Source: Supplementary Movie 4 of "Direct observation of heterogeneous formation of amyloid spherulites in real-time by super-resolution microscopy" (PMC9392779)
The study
The authors follow purified human insulin as it assembles into amyloid aggregates in acidic salt solution (0.5 M NaCl, 20% acetic acid) on poly-L-lysine-coated glass. There are no cells. Their method, REPLOM, uses TIRF microscopy: about 1 insulin in 10,000 carries Alexa Fluor 647, and each labelled molecule that binds shows as a spot, is located precisely, then bleaches.

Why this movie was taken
It is an example of the method and its analysis applied to one aggregate. It shows computed plots, not raw fluorescence. Top left: located spots (black) over a yellow-red background, probably fitted spot density. Top middle: probably the tree of lines linking neighbouring spots. Top right: the region counted as aggregate (yellow) on purple. Bottom: its area (labelled "Size in pixels") against frame number. Position axes have no printed unit, probably nanometres. Frames in these experiments were generally 20-40 s apart; the exact interval and the temperature (45, 37 or 32 °C) are not given for this movie.

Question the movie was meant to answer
How do the shape and measured area of a single insulin aggregate change, if at all, over time?

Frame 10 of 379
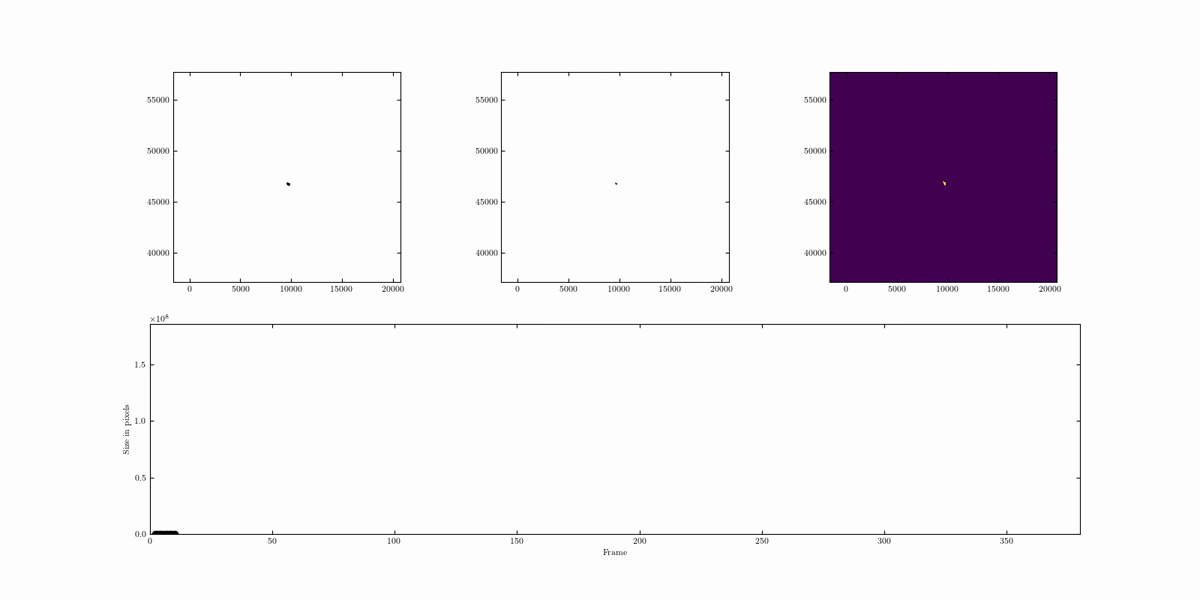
Insulin is a small hormone of two chains joined by disulfide bonds, and it normally circulates folded. From other work, acid breaks up its storage hexamers, and in 20% acetic acid it is mostly monomeric (PMC3221682). Monomers that partly unfold can expose sticky segments and stack into cross-β fibrils. Salt speeds this up, by screening charge or, as that study argues, mainly by shifting insulin's conformation. Nucleation is slow, and in related experiments the solution is first warmed for hours to pass most of the lag (PMC12079458). Once a nucleus exists its ends template the addition of more monomers. Fibrils can also branch or seed new ones on their sides, and insulin often builds radial spherulites this way. The experiment asks where new molecules join one aggregate, and so what shape it takes and how quickly its area grows.

No growing aggregate can be recognised yet. The first labelled insulins to be plotted sit in one tight cluster, a few hundred units across (probably nanometres), and the measured area is close to zero. With about 1 molecule in 10,000 labelled, even this cluster could stand for many thousands of unlabelled insulins, unless some spots are repeat detections of one dye. It could be a young nucleus or a small clump stuck to the polylysine-coated glass; sustained spreading from this point would favour a nucleus. No direction of growth is evident.

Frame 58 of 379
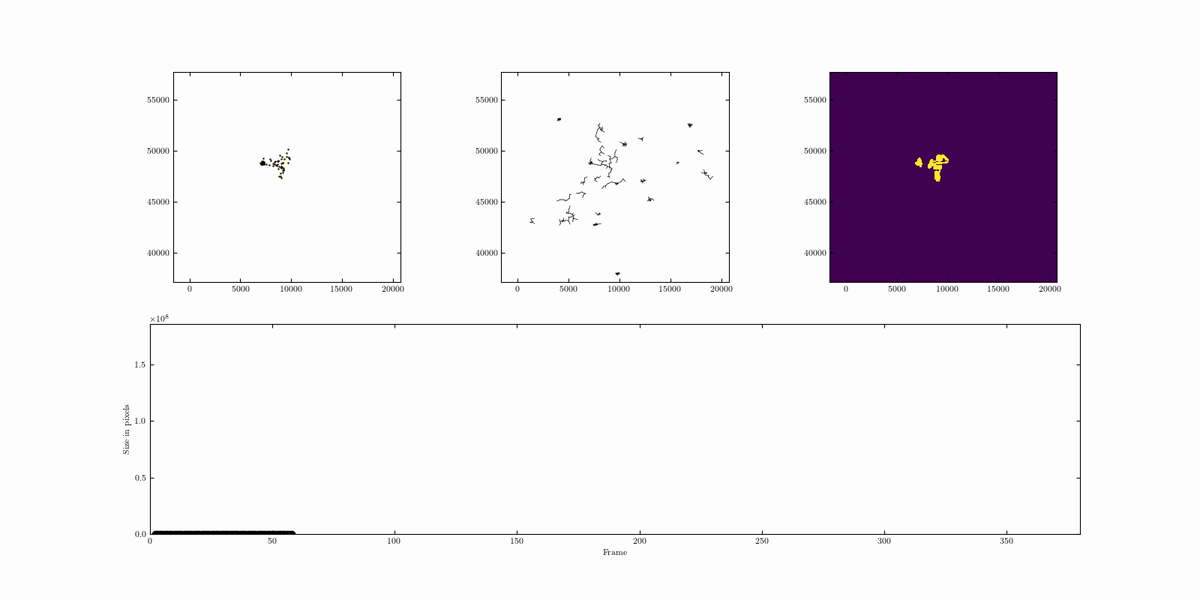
Insulin is now binding at many separate places rather than only at the first cluster. Linked groups appear one after another over some 15,000 units, and by frame 58 they are densest around the centre, with a smaller gathering toward the lower left. The region counted as aggregate switches from the first cluster to a distant compact one by frame 34, then to a looser central group just at frame 58. Nothing has migrated: the earlier clusters remain in the linkage tree, so the analysis has probably reselected one group among several.

The compact clusters that barely spread could be stuck clumps or repeat detections of one dye. The looser central group fits better with new molecules joining at different sites, perhaps on a young fibril network whose unlabelled bulk is invisible. Independent binding to the glass is still possible, and the links are computed, not fibrils. Measured area stays near zero on this scale, but that flat stretch is not good evidence of a lag: until frame 58 it follows only a compact cluster, while the drawn linkage tree grows more than tenfold.

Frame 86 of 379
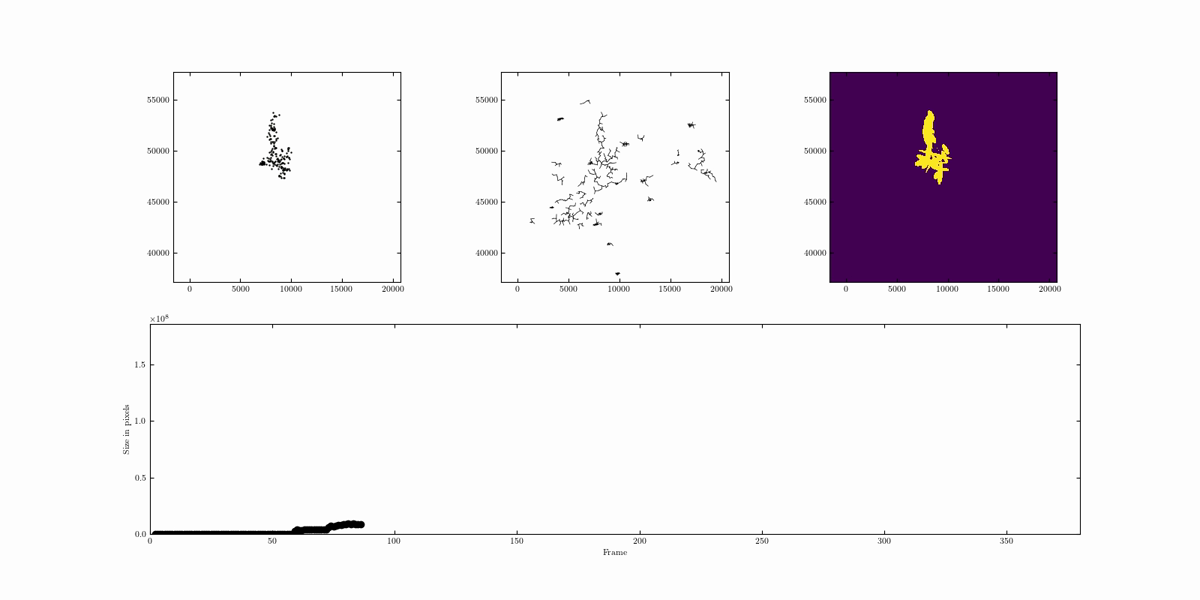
Insulin now keeps joining the central aggregate, which supports reading the loose group as growing amyloid rather than chance sticking. New molecules both fill in the core and populate a narrow arm on one side, so the counted region changes from separate patches into a core with an arm about 4,000 units long (roughly 4 µm if the units are nanometres). This lopsided shape suggests fibrils or a bundle extending in a preferred direction, not an evenly radiating spherulite, although later binding could still fill the other sides.

The area rises in steps near frames 60 and 73, climbs slightly, then levels off by about frame 81. Those jumps probably overstate the growth rate: much of the arm was already in the linkage tree at frame 58, and the analysis seems to have joined it to the core once enough labelled molecules bridged the gap. The arm's tip does gain new molecules, by roughly 1,000 units. The lower-left group also gains links but remains uncounted; whether it belongs to the same network is unresolved.

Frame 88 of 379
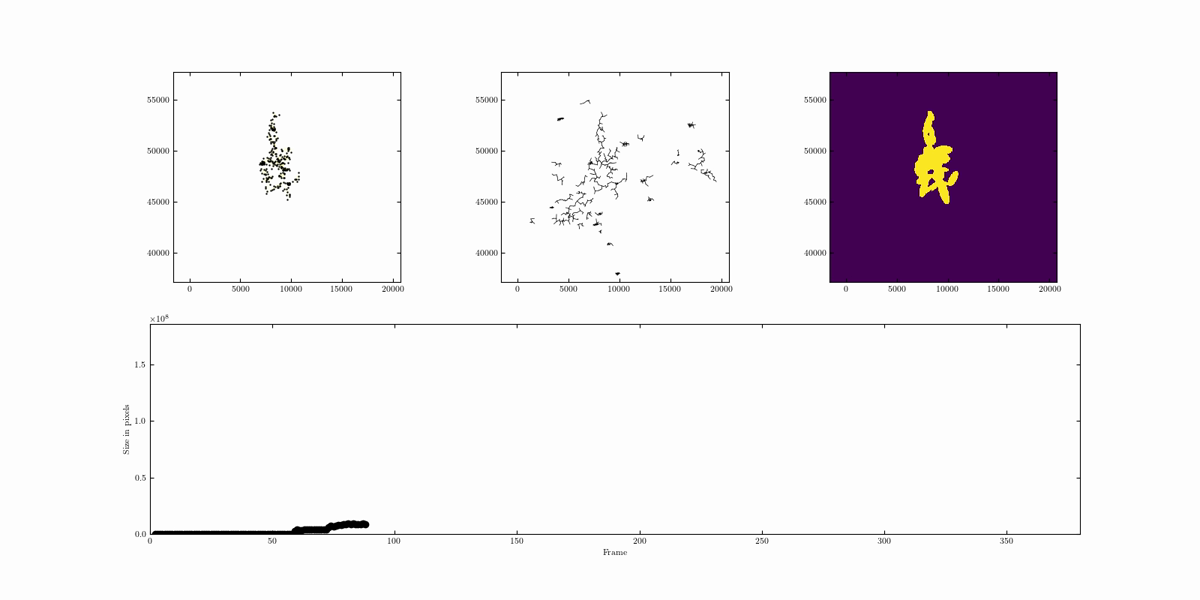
The aggregate's counted territory now reaches about 2,000 units beyond the core on the side opposite the arm, within two frames, but little of this is likely to be new growth. The linkage tree hardly changes, and most of the molecules now included there had already bound and been linked by frame 86. Probably one or a few insulins landed in a gap and brought neighbouring groups within the analysis's joining distance. The unlabelled fibrils between them may have been continuous earlier, but such sparse labelling cannot show that.

The new region makes the aggregate less one-sided, so my earlier emphasis on a preferred direction partly reflected which molecules were being counted. It now looks more like a core with extensions on several sides, which branching could produce, though no branch point is resolved. The area curve stays flat through frame 88 despite the visibly larger region, so the plotted value may lag. The adjacent lower-left group remains uncounted.

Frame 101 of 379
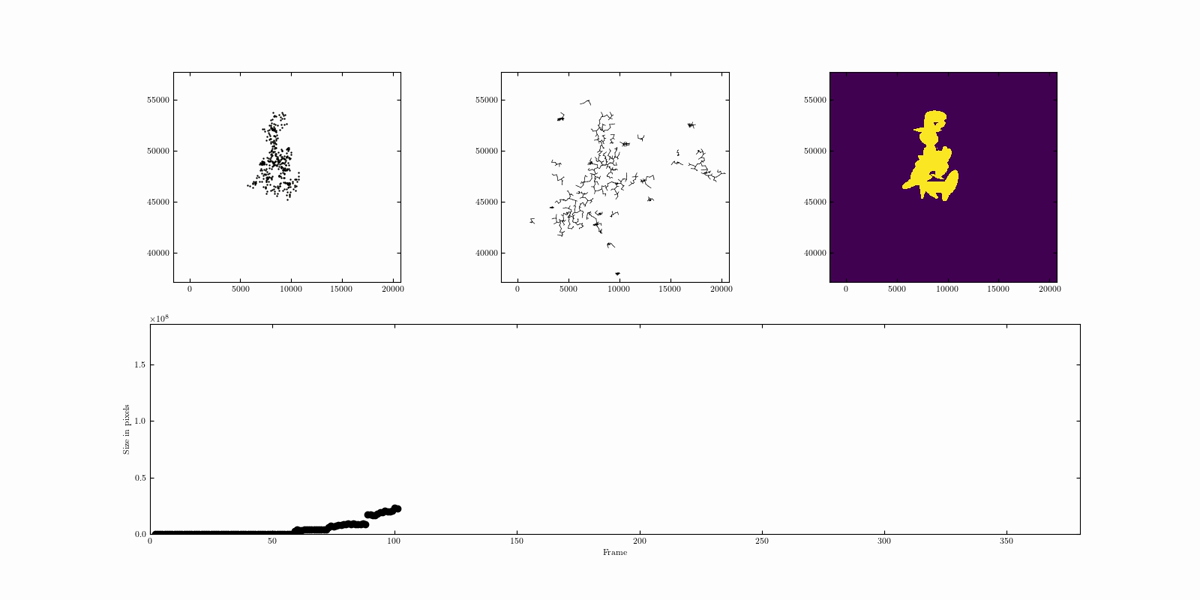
Insulin keeps joining the aggregate, whose arm is now counted as thicker but no longer. The arm's tip stays near its frame 88 position, and until frame 98 its width hardly changes. At frame 99 a strand of linked molecules beside it is added almost at once, and the arm becomes roughly twice as wide. Such a sudden step suggests that several molecules had already bound there and were recognised together, perhaps on a side branch or a neighbouring fibril in a bundle; neither is resolved. The short spurs along the arm come and go between frames and are not reliable branches.

The counted area rises about 2.5-fold. Most of that comes as a jump just after frame 88, confirming that the curve lagged the enlarged region; the slower climb afterwards is the better guide to real growth. Around frame 93 the core gains an extension toward the lower-left group, which is itself gaining molecules. The two may be parts of one network, though most of that group is still uncounted. The compact outlying clusters barely change, as expected of stuck clumps or repeat detections rather than growing amyloid.

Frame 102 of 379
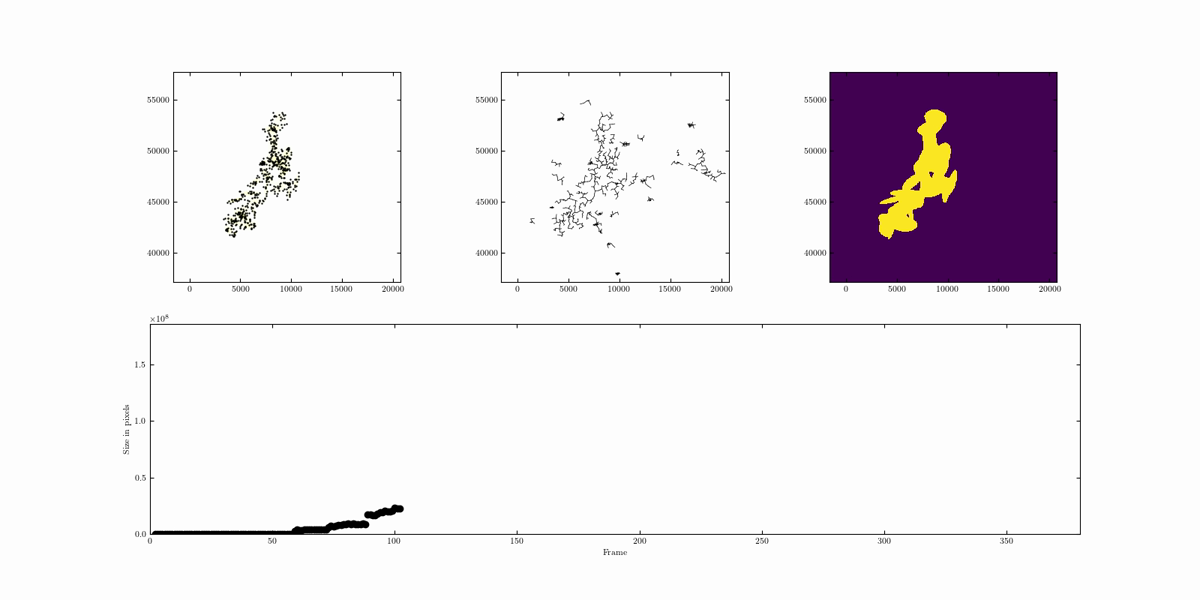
The central aggregate and its lower-left neighbour are now counted as one, but this is mainly recognition of insulin that had already bound. The counted region reaches about 4,000 units farther in a single frame, while the linkage tree is nearly unchanged and most of the newly included molecules were in it at frame 101. Probably one or a few labelled insulins landed in the remaining gap. That supports one continuous network, though two separately nucleated aggregates growing into each other would look the same.

The aggregate now spans roughly 13,000 units from arm tip to lower-left end, nearly three times as long as it is wide, so it is clearly elongated rather than round. The area curve has not yet shown the step, probably lagging again as it did at frame 88.

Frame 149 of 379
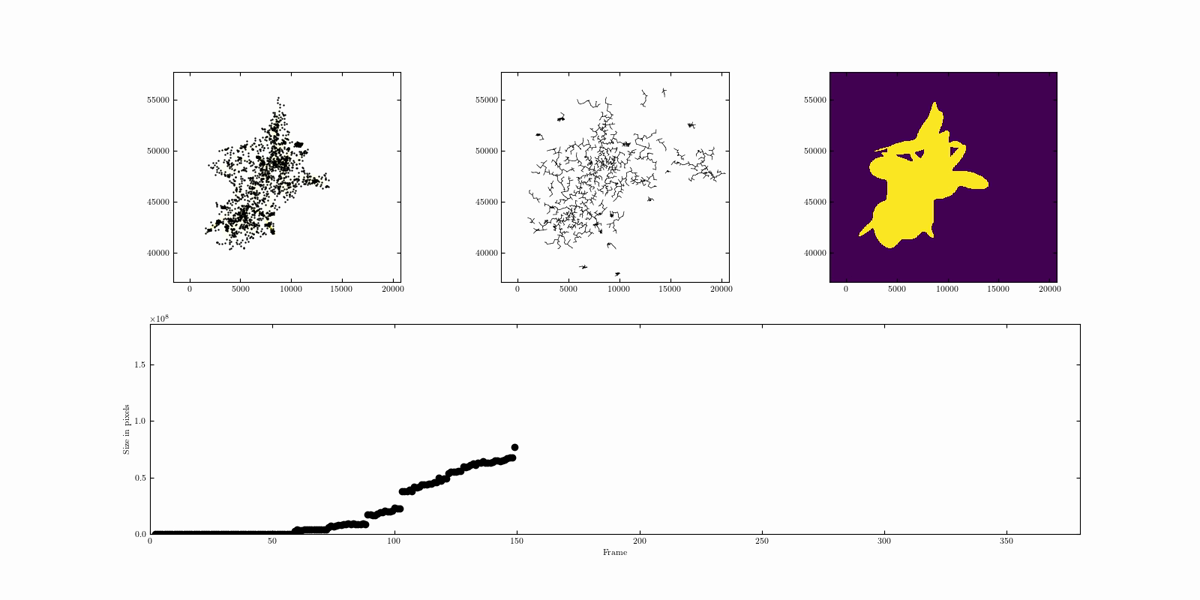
Insulin now binds around much of the aggregate's perimeter as well as in its interior, so the aggregate widens more than it lengthens. New molecules fill the gaps between the core and the lower-left part and build up along the left flank, which was almost empty at frame 102. Between about frames 110 and 126 the core also gains a right-hand arm about 3,000 units long, partly by taking in molecules linked there earlier. The first arm's tip advances only about 1,000 units. The elongated shape I stressed earlier was therefore a stage: the outline is now broad and lobed. Side branching or secondary nucleation on fibril surfaces would spread binding sites this way, though separate aggregates merging could contribute.

The measured area more than triples. The jump just after frame 102 is the delayed merger, and the last one, at frame 149, probably comes from joining the left flank, where molecules had already gathered. Between them the area climbs steadily, faster than before frame 102, as expected if a larger aggregate offers more sites. It then slows from about frame 135, perhaps partly because flank molecules were not yet counted. The far-right group stays separate but also gains, its links increasing by about half.

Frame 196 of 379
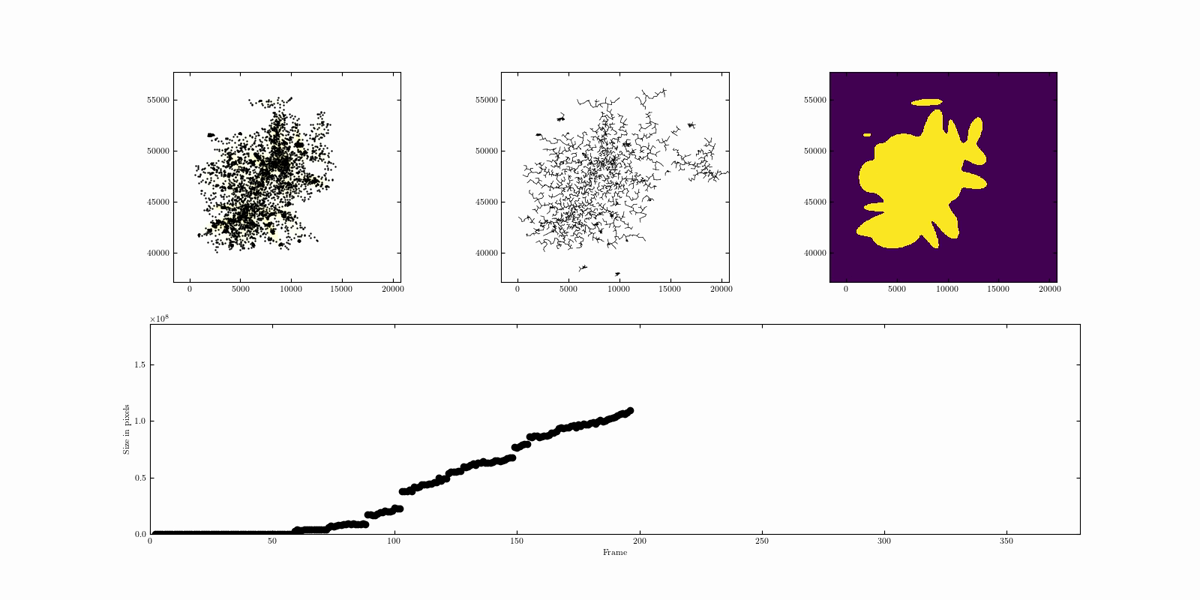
Insulin is now filling the bays between the lobes more than it is pushing out the tips, so the aggregate becomes rounder and more solid. New molecules bind in the interior, spread the left flank outward by roughly 1,000 units, and populate the lower-right side, nearly empty at frame 149. The original arm barely advances. Binding on nearly all flanks makes my early case against a radiating spherulite weaker, although the core and lower-left part remain dense, as two merged centres might.

The area rises about 40%, with one jump near frame 155 that is probably another joining of bound molecules. Otherwise it climbs fairly steadily, with no sign yet that monomer or binding sites are running out. The finger-like projections change from frame to frame while the links persist, so they are not reliable branches. A compact outlying cluster is now counted too, probably because growth came within joining distance; the far-right group stays separate.

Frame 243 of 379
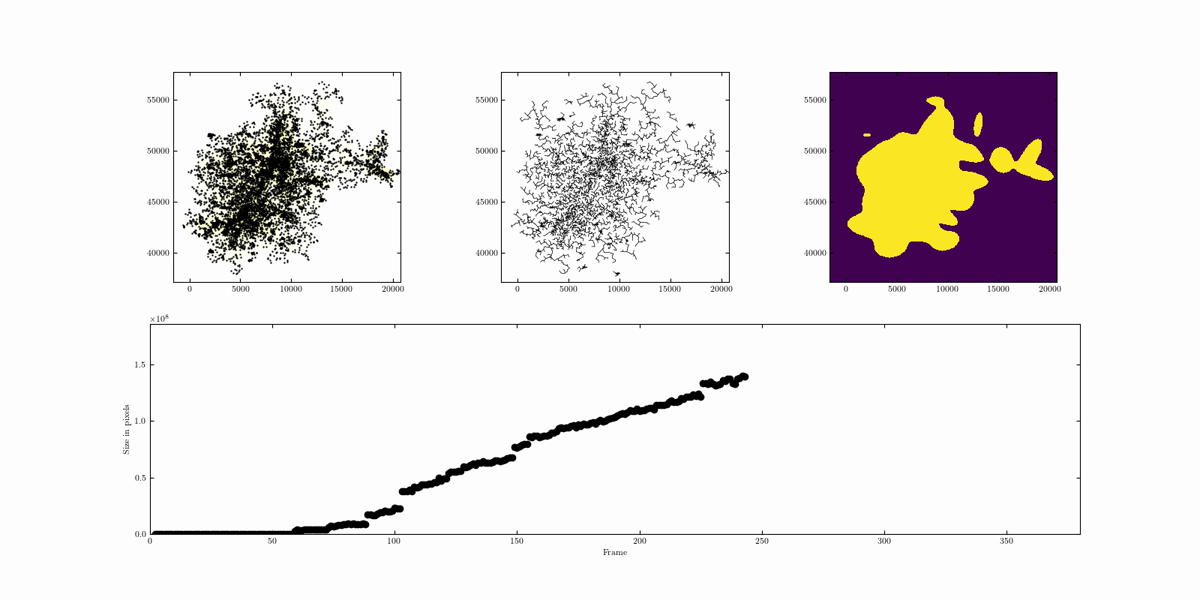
Insulin is still joining on nearly every side, so the aggregate spreads outward and thickens inside without a favoured direction. The left and lower edges gain roughly 1,000 units, with scattered molecules reaching farther, and even the early arm's tip, nearly still until now, advances by about 1,300. Many new molecules also bind at the upper left. Spot density stays highest in the original core and the lower-left part, which favours two merged centres, although a single branching network could also be uneven.

The area rises about 28%. Over a third of that comes in one jump near frame 225, when the far-right group is joined. Its molecules had mostly bound by frame 196; new binding along the facing edge probably closed the gap. The counted region still shows it as islands, so the physical connection is uncertain.

Apart from the jump, the area climbs as fast up to frame 224 as it did between frames 155 and 196, and somewhat more slowly afterwards. New links meanwhile form about half again as fast as in the previous interval, so insulin supply is not visibly failing. The later slowing could instead reflect infilling, which adds insulin without area. The small dips are probably boundary refitting, not dissolution.

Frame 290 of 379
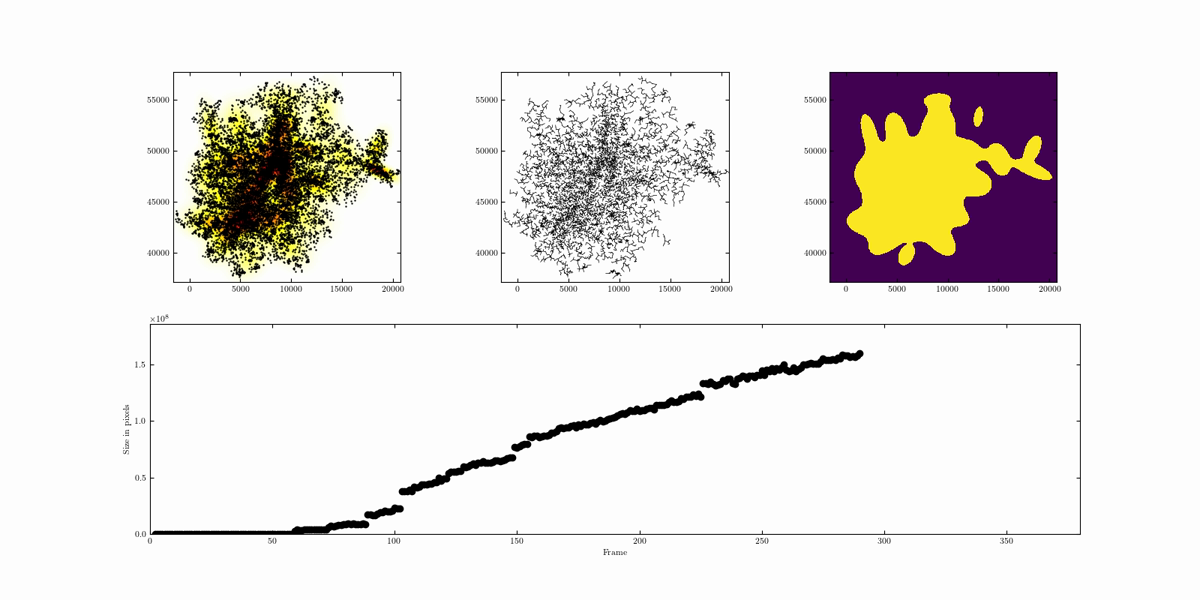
Insulin is still binding over nearly the whole aggregate, but its outer front now advances slowly. Over 47 frames the interior links grow denser and the notches on the right flank fill in, while most tips move less than about 1,000 units. At the upper left, molecules that had mostly bound earlier are now dense enough to count as projections, usually two and sometimes one, so their exact shape should not be trusted.

From about frame 272 a narrow bridge sometimes joins the far-right group to the main body, as at frame 290, but the group is an island again in many frames between. The molecules in the gap are increasing, so the two are coming closer, yet the density there is only borderline for the analysis. Physical contact remains uncertain, because unlabelled fibrils cannot be seen.

The area rises about 14% without a large jump, more slowly than between frames 155 and 196. A rounded aggregate whose edge advanced at constant speed would gain area ever faster, so outward growth per length of edge is probably falling. New links still form at least as fast as over the previous interval, about half of them inside the existing outline, so a shortage of insulin is unlikely to be the cause. Binding that goes into infilling or above the glass, or crowded fibril ends at the front, fits better.

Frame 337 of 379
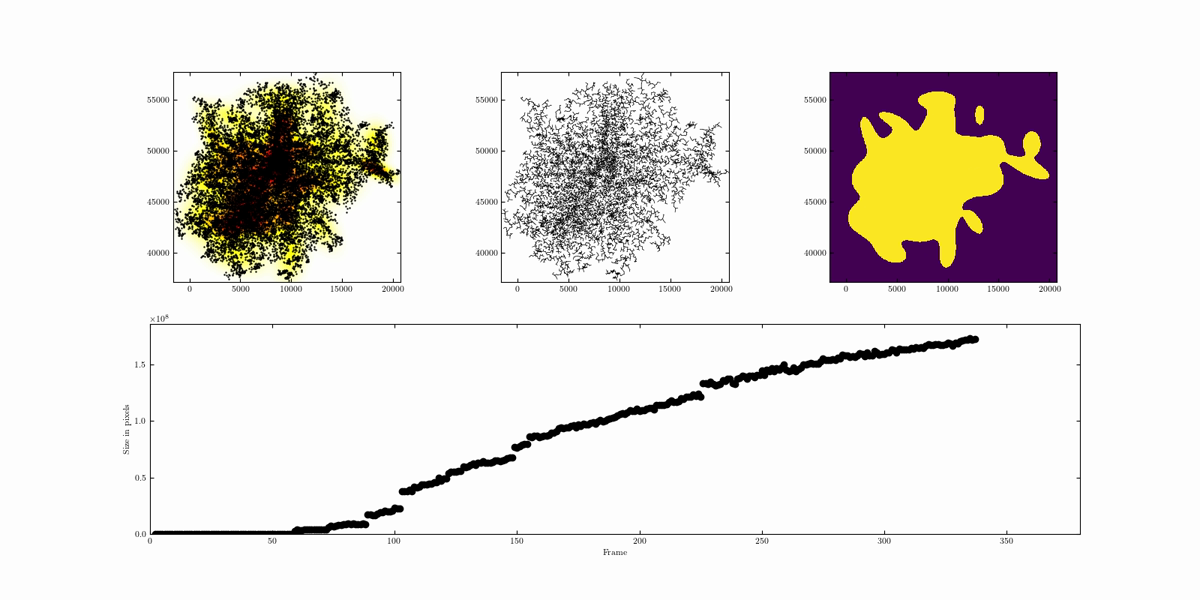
Insulin is still binding, and the aggregate now gains more inside its outline than beyond it. Interior links keep getting denser, so monomer has not run out. The clearest lasting change is on the right flank: the bay beside the bridge to the far-right group closes to a small hole around frames 300-307, reopens as a hole a few times, and is filled after about frame 328. The bridge itself keeps breaking and reforming in the outline while its links persist, but it is present in more than half of the frames now, consistent with slow filling of the gap. New molecules also extend the lower edge by about 1,000 units at one lobe, while the upper tip hardly moves.

The area rises only about 8%, against 14% over the previous equal interval, equivalent to the whole edge advancing a few hundred units. Links are added only slightly more slowly than before, so binding as a whole slows much less than the area does. Crowded fibril ends remain possible, as does growth upward beyond TIRF's shallow reach; a modest fall in monomer supply cannot be excluded.

